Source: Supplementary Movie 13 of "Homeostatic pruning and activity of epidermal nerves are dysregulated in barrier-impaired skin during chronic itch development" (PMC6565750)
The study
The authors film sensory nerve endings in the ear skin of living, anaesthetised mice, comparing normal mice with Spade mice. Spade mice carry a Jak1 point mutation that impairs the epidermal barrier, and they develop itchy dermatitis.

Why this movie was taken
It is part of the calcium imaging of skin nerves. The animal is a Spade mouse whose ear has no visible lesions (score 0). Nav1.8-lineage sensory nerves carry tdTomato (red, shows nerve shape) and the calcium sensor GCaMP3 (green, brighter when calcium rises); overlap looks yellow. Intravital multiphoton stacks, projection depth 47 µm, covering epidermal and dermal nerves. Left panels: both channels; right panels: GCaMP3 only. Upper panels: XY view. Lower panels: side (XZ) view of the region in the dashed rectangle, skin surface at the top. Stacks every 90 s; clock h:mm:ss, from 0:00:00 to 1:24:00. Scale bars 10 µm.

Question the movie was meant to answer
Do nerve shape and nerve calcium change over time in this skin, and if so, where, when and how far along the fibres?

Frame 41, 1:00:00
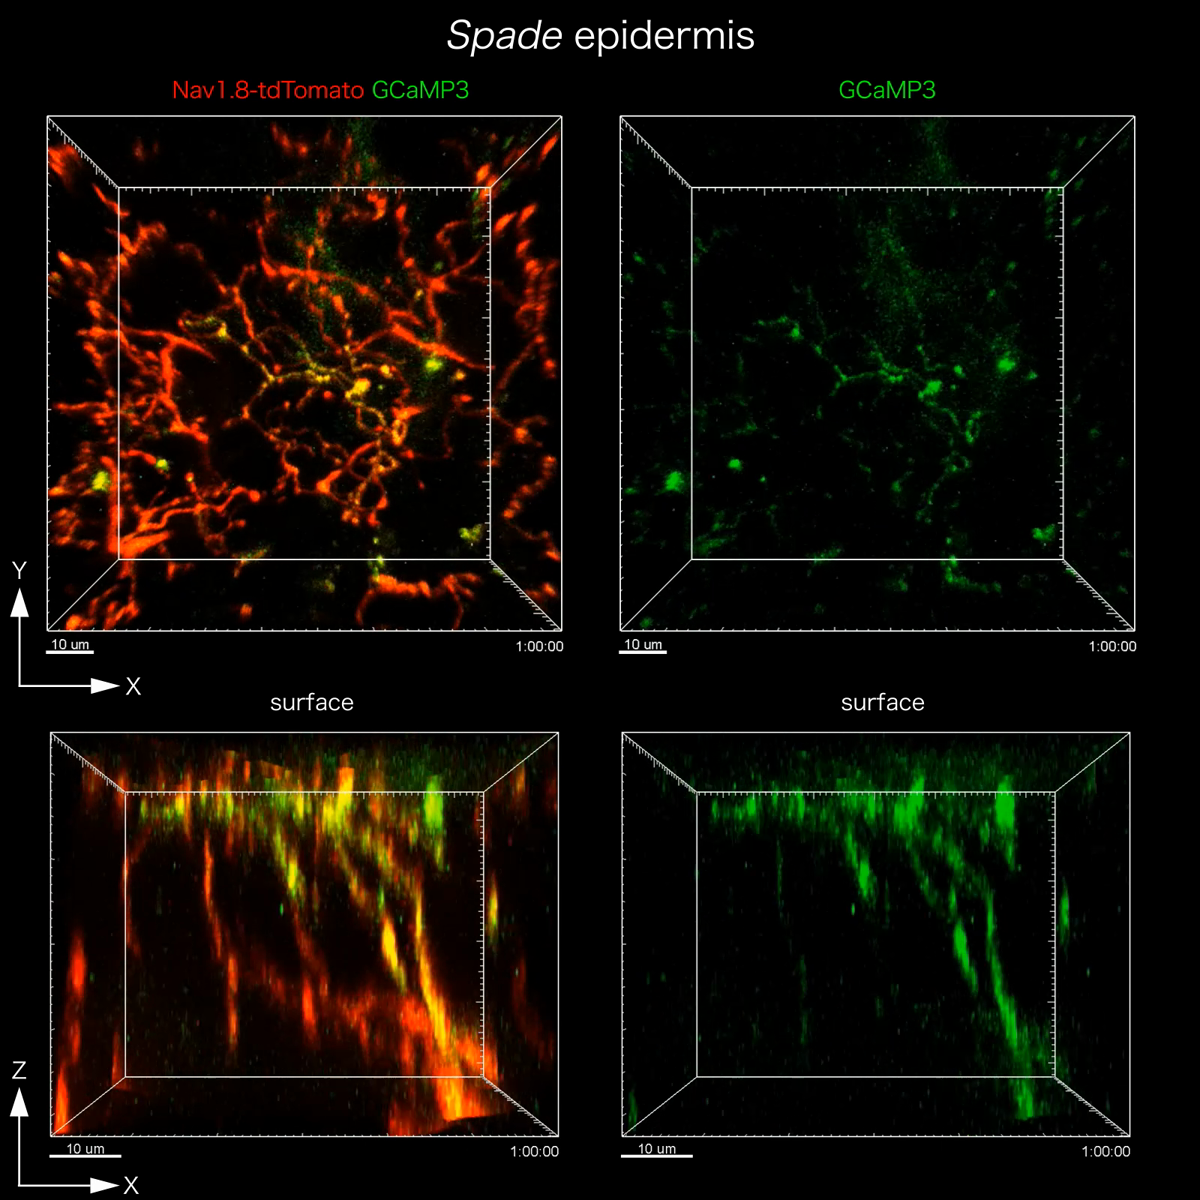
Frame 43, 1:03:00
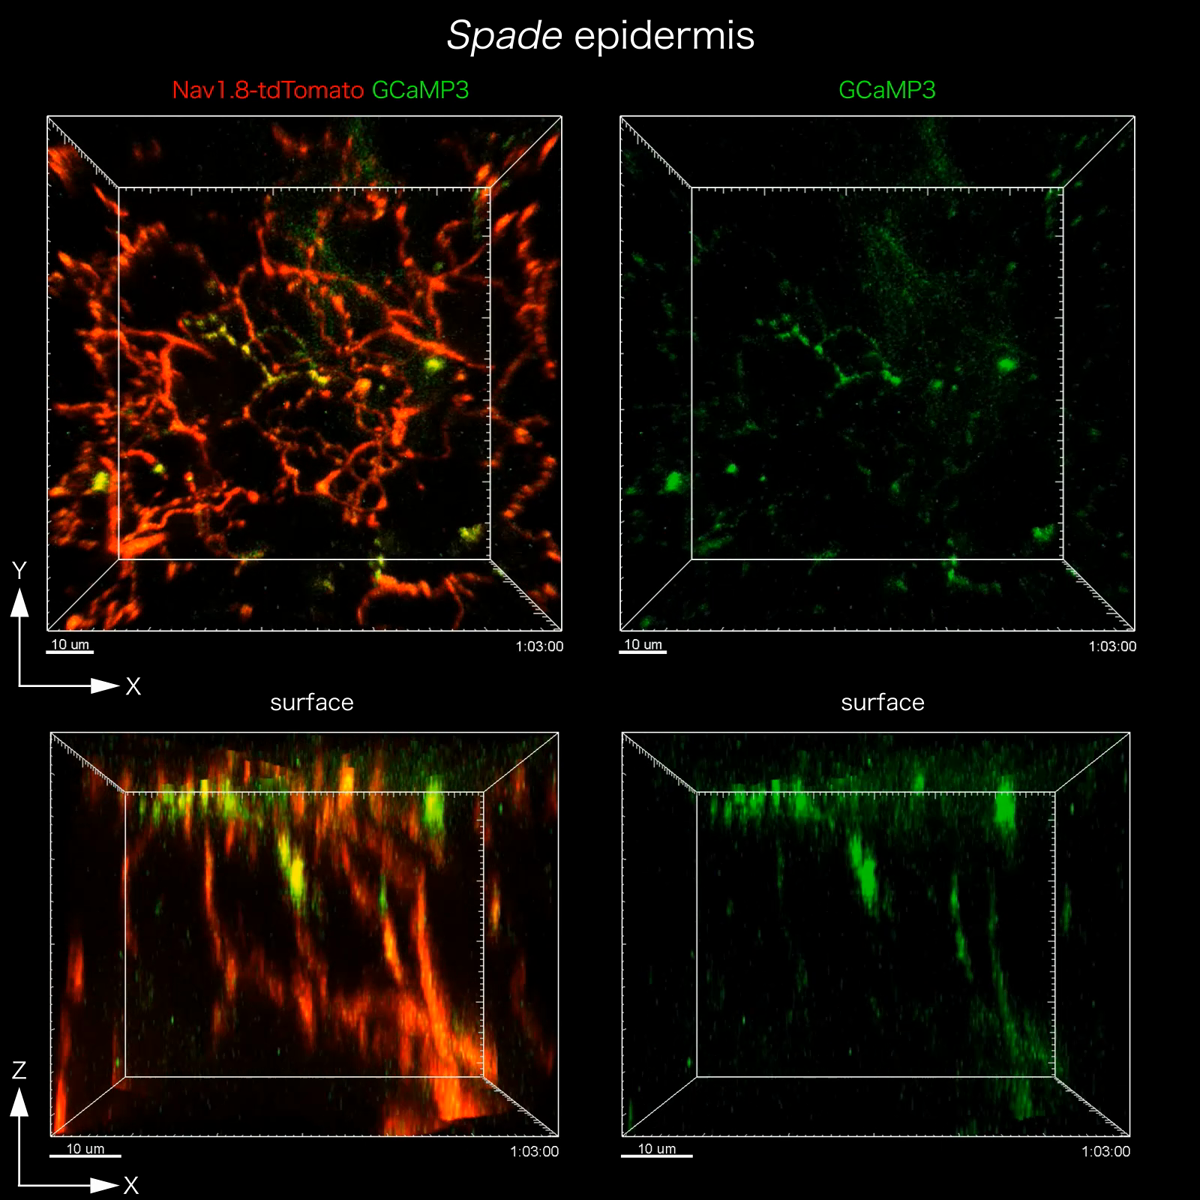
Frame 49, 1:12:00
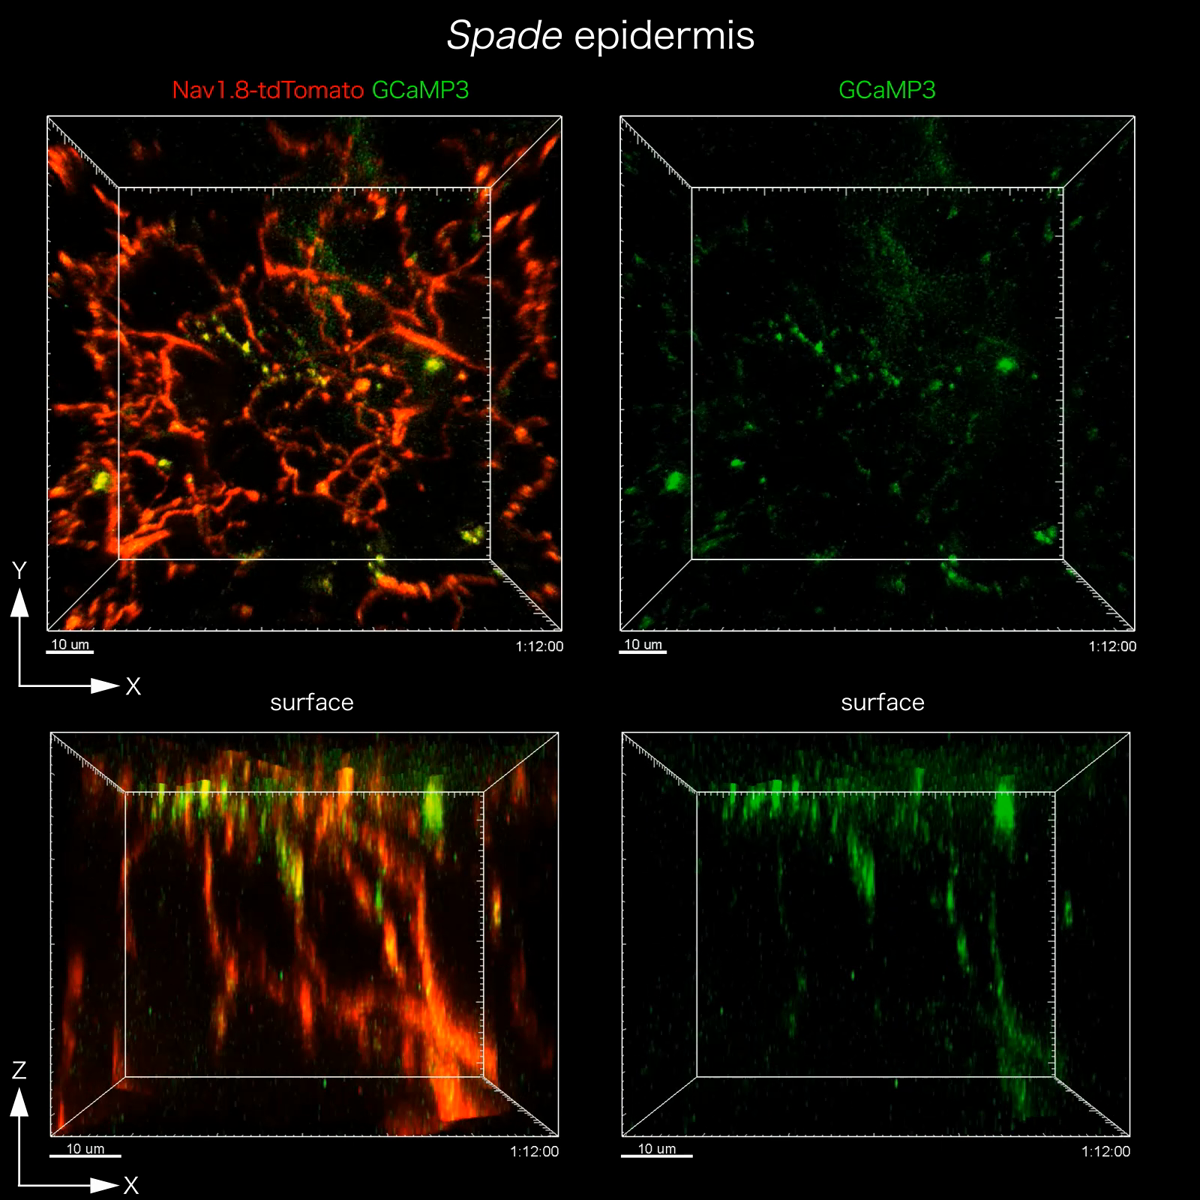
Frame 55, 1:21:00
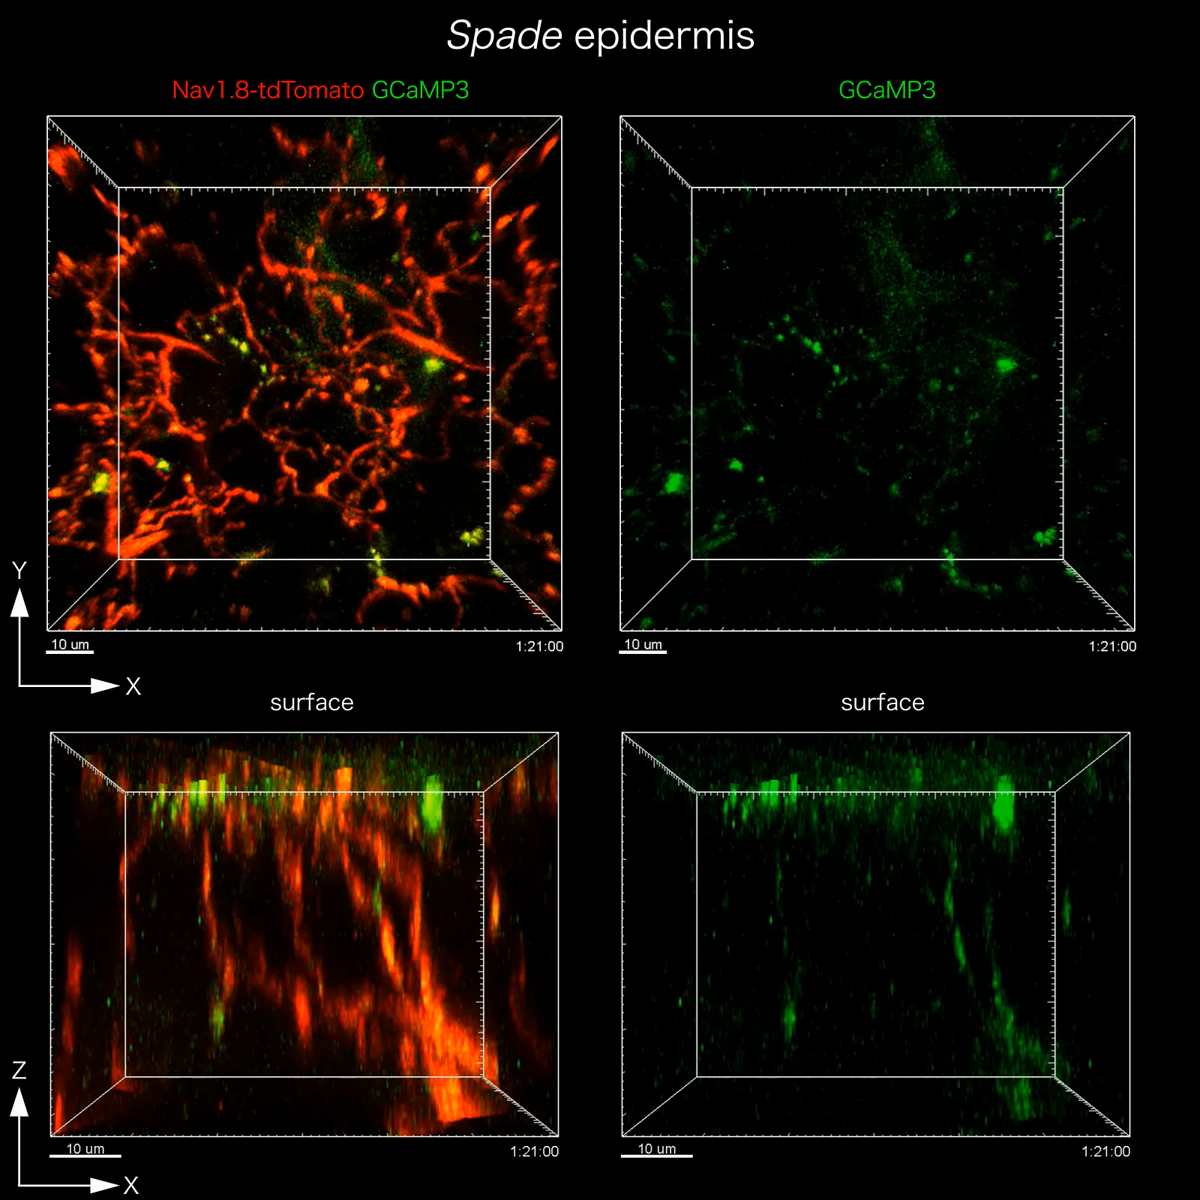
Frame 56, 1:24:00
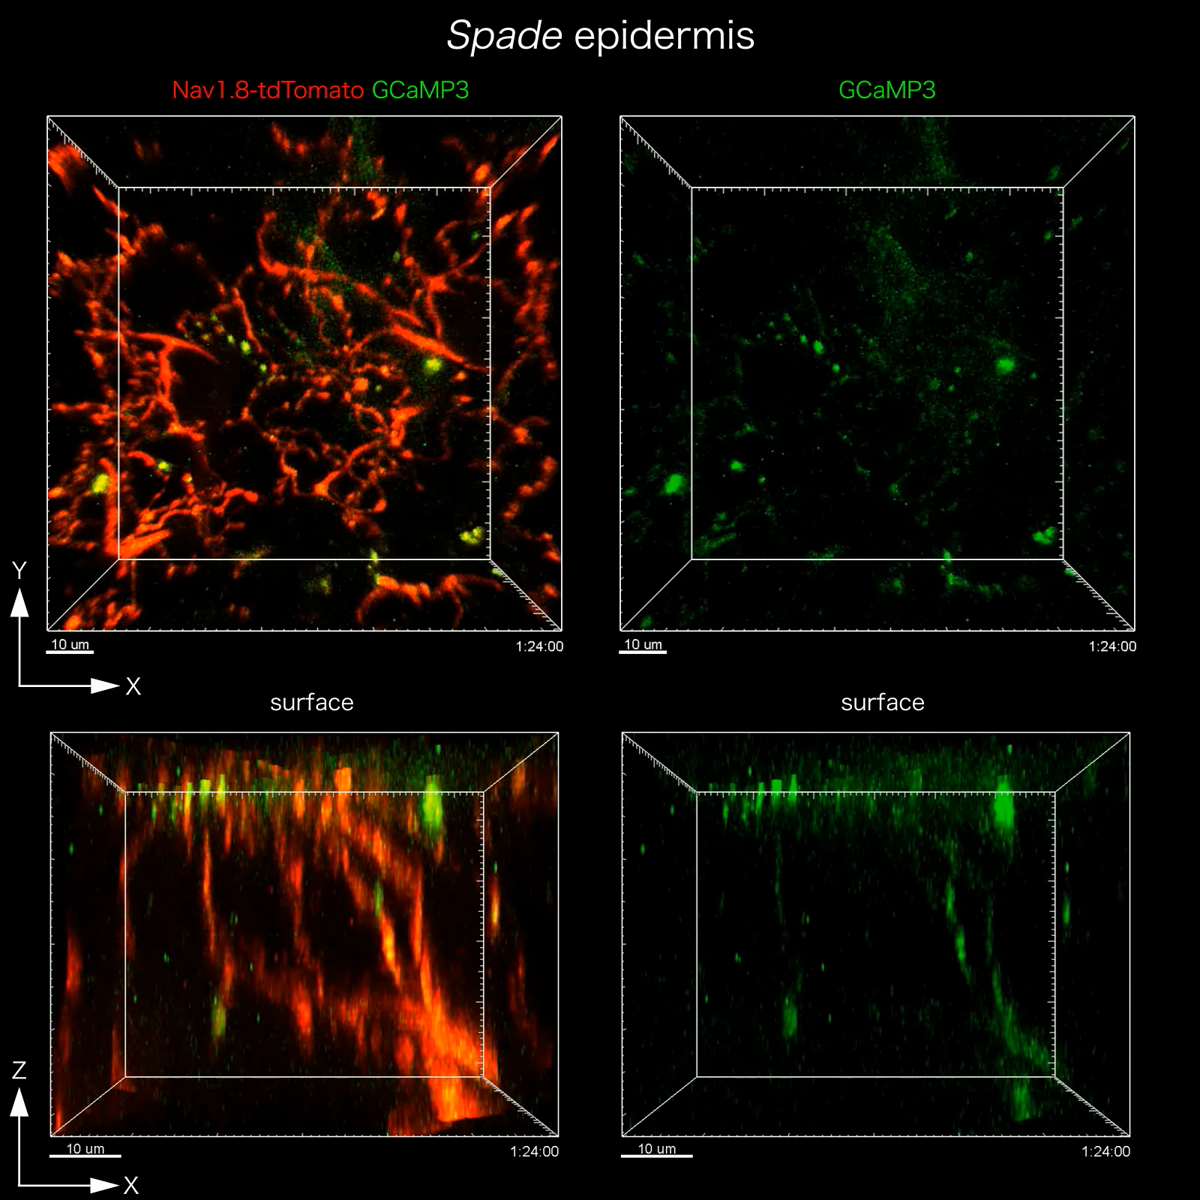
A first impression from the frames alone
Fragmentation starts within one interval of the strong calcium rise, with no visible lag. Seen: tdTomato is continuous along the branch at 1:00:00, has gaps between swellings at 1:03:00, and is mainly separate beads by 1:12:00. Thick neighbours stay continuous. Known: a severed axon in classical Wallerian degeneration usually stays intact for hours before it fragments. Inference: the minutes-long course suggests direct calcium-driven or mechanical/osmotic beading rather than the delayed programme, or a late stage of a process that began before the strong rise.

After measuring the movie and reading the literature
Skin nerve branch breaks minutes after calcium surge
In itch-prone mouse skin, a thin nerve branch that was still continuous when its calcium was first seen high had gaps in the next image three minutes later and was mostly beads within about twelve minutes, an event the source paper already reports as pruning.

What cannot be settled comes first: there is no membrane label and no calpain or SARM1 test, so the cause of breakage is untested.

The observation holds. A superficial nerve branch and the thin loop joined to it are continuous when calcium is first seen high at 60 min, have gaps at 63 min, and are mostly beads by 69-72 min. Gaps along the branch rise from 0.03 to 0.14, 0.23 and 0.28 over successive images; in the loop, from 0 to 0.25 in one step. Branch calcium (dF/F) jumps from about 0 to 2.2, then 3.2. The movie holds one image per 3 min in repeated frames, so the lag is below about 6 min, not zero.

The control movie, at 90 s, was measured in its green-only panel. Calcium rises at frame 35; a thin link falls below its earlier range 3 min later and a thicker bridge 6 min later. Together, 4 of 4 paths in 2 recordings were still connected at first high calcium. But 2 of the 4, the loop and the thin link, had weak dips before calcium rose, so the clean order rests on one path per recording. Two of two fibres that spiked briefly survived, one after temporary weakening. A further patchy branch in the control movie showed no obvious calcium and was not measured.

The interpretation is partly supported. A course of minutes is shown. As evidence against the delayed Wallerian programme it is weak in one way and fair in another. Weak, because that programme's lag runs from injury, no injury moment is seen here, and severed zebrafish axons can go from continuous to fragmented in two minutes after hours of lag. Fair, because in cut mouse sensory axons in culture the late calcium peak starts about 1.4 h before fragmentation, far longer than here. Small calcium transients at 15-39 min keep the reader's alternative, a late stage of an earlier process, open. In spinal axons the cytosol fragments well before the membrane, so membrane continuity is unknown. Direct calcium, mechanical and leak-first routes cannot be separated.

The source paper reports this event. Figure 5d-f draws the same branch and loop as pruned and starts the pruning bar with the calcium rise; Supplementary Figure 5 and Figure 6 add no ordering. The authors say their low time resolution leaves the order open in normal skin and calcium may follow membrane disruption. What is left as new is a continuity measurement on four paths, a hint and not a result.

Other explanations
1) Late stage of an earlier, possibly SARM1/Wallerian, process. For: its long lag is counted from injury, and no injury moment is seen here; in cut zebrafish axons a segment went from continuous to fragmented in two minutes after a lag of hours, so rapid breaking does not exclude it; A had small calcium transients at 15-39 min. Against: in cut mouse sensory axons in culture the late calcium peak starts about 1.4 h before fragmentation, much longer than 3-10 min here. About 0.25.
2) Mechanical severing or membrane leak first, calcium second. For: the authors do not exclude it; dips before calcium in 2 of 4 paths; Movie 9 beads in one displayed step. Against: red still connected at first high calcium, though a leak would not show in red. About 0.4.
3) Direct calpain or osmotic beading. For: speed and sustained calcium. Against: no perturbation. About 0.3.
4) Display, drift, focus or bleaching artefact. Against: small drift, surviving neighbours. Under 0.05.
5) Cytosol beads while membrane stays continuous for the first minutes: about 0.3, not testable here. Rivals 1-3 and 5 overlap.

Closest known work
PMC6565750 (source; opened): the same branch and times, pruning concurrent with calcium. New here is only a continuity measure on 4 paths.
PMC8612704 (opened in passages; nearest outside paper): cut mouse sensory axons in culture, late calcium before fragmentation, same order; differs in injury, culture and a roughly 1.4 h interval.
PMC3780720 (opened in passages): severed zebrafish axons, lag about 3 h then fragmentation sometimes within two minutes; no spontaneous pruning.
PMC7677840 (opened in passages): cut cortical axons, rapid-onset degeneration at 1.7 h; spinal axoplasm fragments at about 30 min but membrane at about 140 min, a caution for cytosolic tdTomato.
PMC8973397 (opened in passages): sensory axotomy in culture, TRPV1-dependent calcium rise prior to fragmentation.

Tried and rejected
Drift, duplicate frames and bleaching as causes: rejected. Green trace in a check used a wrong panel offset (590, edge of search) and was discarded for a check (573). Merged green/red ratio for Movie 12 was replaced by green-only. Two thin controls (H; lower-left) were too faint or noisy. First Movie 12 crop missed most of the event. Loop thinning clearly before calcium: not shown, since control F faded too. My first argument that a short calcium-to-break lag fits the injury programme was narrowed after checks. In a check a thin branch right of the Movie 12 event also became patchy with no obvious green; possibly the second pruned branch, not measured, and it would count against calcium in every pruning.

